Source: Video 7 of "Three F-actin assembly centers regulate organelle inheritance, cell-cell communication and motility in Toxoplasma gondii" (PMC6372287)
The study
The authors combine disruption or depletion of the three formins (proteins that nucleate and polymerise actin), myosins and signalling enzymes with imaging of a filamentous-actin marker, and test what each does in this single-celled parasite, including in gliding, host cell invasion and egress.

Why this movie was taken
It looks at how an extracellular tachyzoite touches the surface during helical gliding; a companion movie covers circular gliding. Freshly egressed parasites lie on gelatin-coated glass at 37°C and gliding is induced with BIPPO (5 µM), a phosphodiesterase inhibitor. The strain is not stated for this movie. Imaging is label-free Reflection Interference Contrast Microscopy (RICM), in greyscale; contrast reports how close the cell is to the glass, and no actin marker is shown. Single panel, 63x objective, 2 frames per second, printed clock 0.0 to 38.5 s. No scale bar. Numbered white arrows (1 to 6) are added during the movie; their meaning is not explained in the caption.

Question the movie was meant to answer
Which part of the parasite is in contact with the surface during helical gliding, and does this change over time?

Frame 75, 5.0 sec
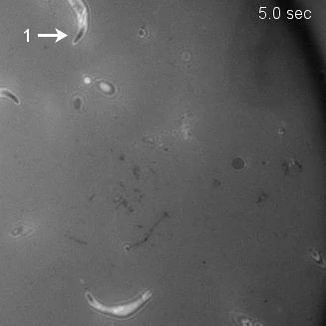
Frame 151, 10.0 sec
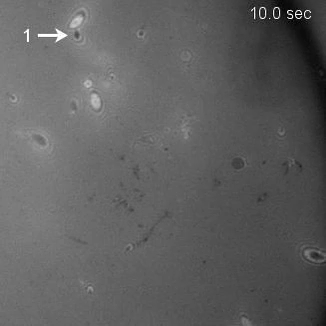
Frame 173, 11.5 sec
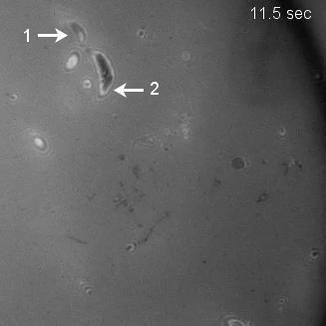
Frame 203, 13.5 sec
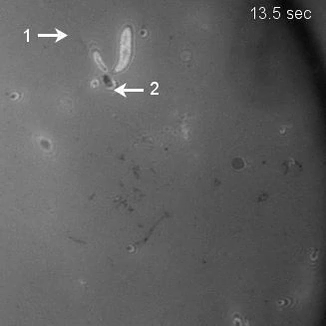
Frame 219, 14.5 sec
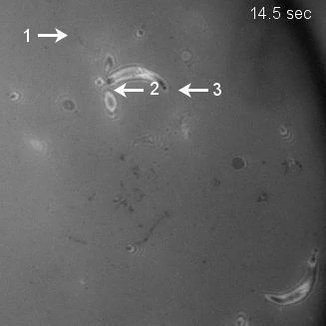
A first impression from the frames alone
Every travelling crescent lands with its convex side on the left of its direction of travel. Seen: in all five bridges of the followed cell (11.0, 14.5-15.0, 22.5-23.0, 27.5, 33.0-34.0 s) the body bulges to the left of its heading as displayed, although the heading ranges from down to right to left. The left-edge cell (5.0-5.5 s), lower crescent (5.0-6.5 s) and lower-right cell (14.5-15.5 s) do the same. The notes describe curvature but not this fixed handedness. Established: Toxoplasma gliding is chiral, and earlier work describes helical gliding as starting with the cell on one side, while circular gliding runs in one fixed sense. Inference: the cell re-lands on the same flank each cycle, so the half turn that resets it must be completed while only the rear holds. The same chirality in several cells points to built-in cell architecture rather than local surface cues.

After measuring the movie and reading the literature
Parasites land on the same side each cycle
In this movie, each of 9 measurable landings by 4 corkscrewing Toxoplasma cells put the curved back on the left of the direction of travel, as already described for this kind of gliding, which starts each cycle on the cell's left side.

A tachyzoite is a crescent, so when it lies flat its curved back shows which flank is down, if its leading end is known. The first reader proposed that every travelling cell here lands with its convex side to the left. Counted, this is 9 of 9 measurable landings in 4 cells; a tenth, at arrow 1, is cut by the border and undecided. With cells as units the movie alone is weak evidence (P = 0.125). Headings were assigned by hand, and two cells landed only once in view.

In the followed cell the tip touches first, the body lays down as a bridge, the tip lifts away and the footprint shrinks to a spot near where the tip first touched; that spot anchors the rear in the next cycle. Over five bridges with very different headings the mid-body lies 8 to 17 px left of a chord of about 55 px. Moving both chord ends by up to 4 px keeps the sign in the best image of every one of the nine landings.

Some measurements went the other way. One image of the third-to-fourth bridge reads -16 px because the profile picks a neighbouring cell. Fully automatic headings flipped in two edge cells, and masks failed near arrows and neighbours. By eye these bodies are convex-left.

The one circular glider in video 6 is a contrast: it turns counter-clockwise with its convex side on the right, in 60 of 61 points, or 50 of 59 with a noisier step-by-step heading. Published circular gliding is counter-clockwise, so the display appears unmirrored and convex-left means left flank down; this is inference. Videos 3 and 4 cannot be scored.

The rule is already in print. PMC9839348 says that the cell starts with its left side down, rolls to its right side, and flips back to the left. PMC3906025 adds the clockwise arc and a link to the left-handed microtubule spiral. PMC11631758 gives left for helical and right for circular gliding, with a model. They cite Håkansson 1999, which I could not open. Figure 7J of the source shows two of these landings without remarking on handedness.

What is seen is a constant landing side. Re-landing on the same flank is well supported by outline and literature. The cause, and the claim that the whole reset happens while only the rear holds, are untested; published accounts place a roll during forward movement before the flip back. I score it as real but already known.

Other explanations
1. Wrong leading end in an edge cell. For: automatic heading flipped in the left-edge and lower-right cells, and neither the left-edge cell nor the lower crescent has a second landing to check it. Against: first-contact spots precede the body, and the followed cell and the lower-right cell's second landing have clear order and a trailing rear contact. About 10% that one of the 9 is misassigned; about 3% that the rule fails.
2. Chance in few cells. For: 4 of 4 alone is P = 0.125. Against: five repeats in one cell and agreement with a published rule. About 2%.
3. Mirrored display. It would change left to right flank but not the constancy. Against: video 6 turns counter-clockwise as published. About 5%.
4. Local surface cue or flow. Against: different headings within one cell. About 1%.

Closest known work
Nearest, PMC9839348 (opened at passages): helical gliding starts with the left side on the substrate, convex face taken as dorsal, rolls to the right side, then flips back to the left to repeat; cites Håkansson 1999 and also this paper's RICM. Same phenomenon and same reset; it does not score landing side in this movie in the passages read.
PMC3906025 (opened at passages): clockwise arc with 180 degree rotation and flip back onto the left side; circular gliding counter-clockwise; left-handed 3D corkscrews, linked to the left-handed microtubule spiral. Same.
PMC11631758 (opened at passages): left side for helical, right side for circular; models chirality from cell shape and actin flow. Same, with a mechanism.
PMC25631 (Håkansson 1999, the original): tried, not in the open collection; known only through the papers above.
PMC5242020 (opened at passages): gliding in mutants; landing side not found in those passages.
Left as new: only the per-landing count in this RICM movie.

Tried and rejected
Automatic heading from footprint centroids: flipped in edge cells; replaced by first-contact spots and successive landings. Automatic masks: contaminated by arrows and neighbours; replaced by a chord profile. Arrow-1 landing: cut by the border, undecided. Lower-right landing at 8.0 s: looked like a counterexample at first; the contact spot near (317, 257) from 3 to 6 s, the tip extending past it to the upper left and the footprint shrinking back to that spot make it convex-left by the pattern of the followed cell. Jitter test, first attempt: printed no result; rerun as a check. Video 6 with single-step headings: 9 of 59 points came out left; mask jumps and short steps flipping the heading are the likely cause, not checked one by one.

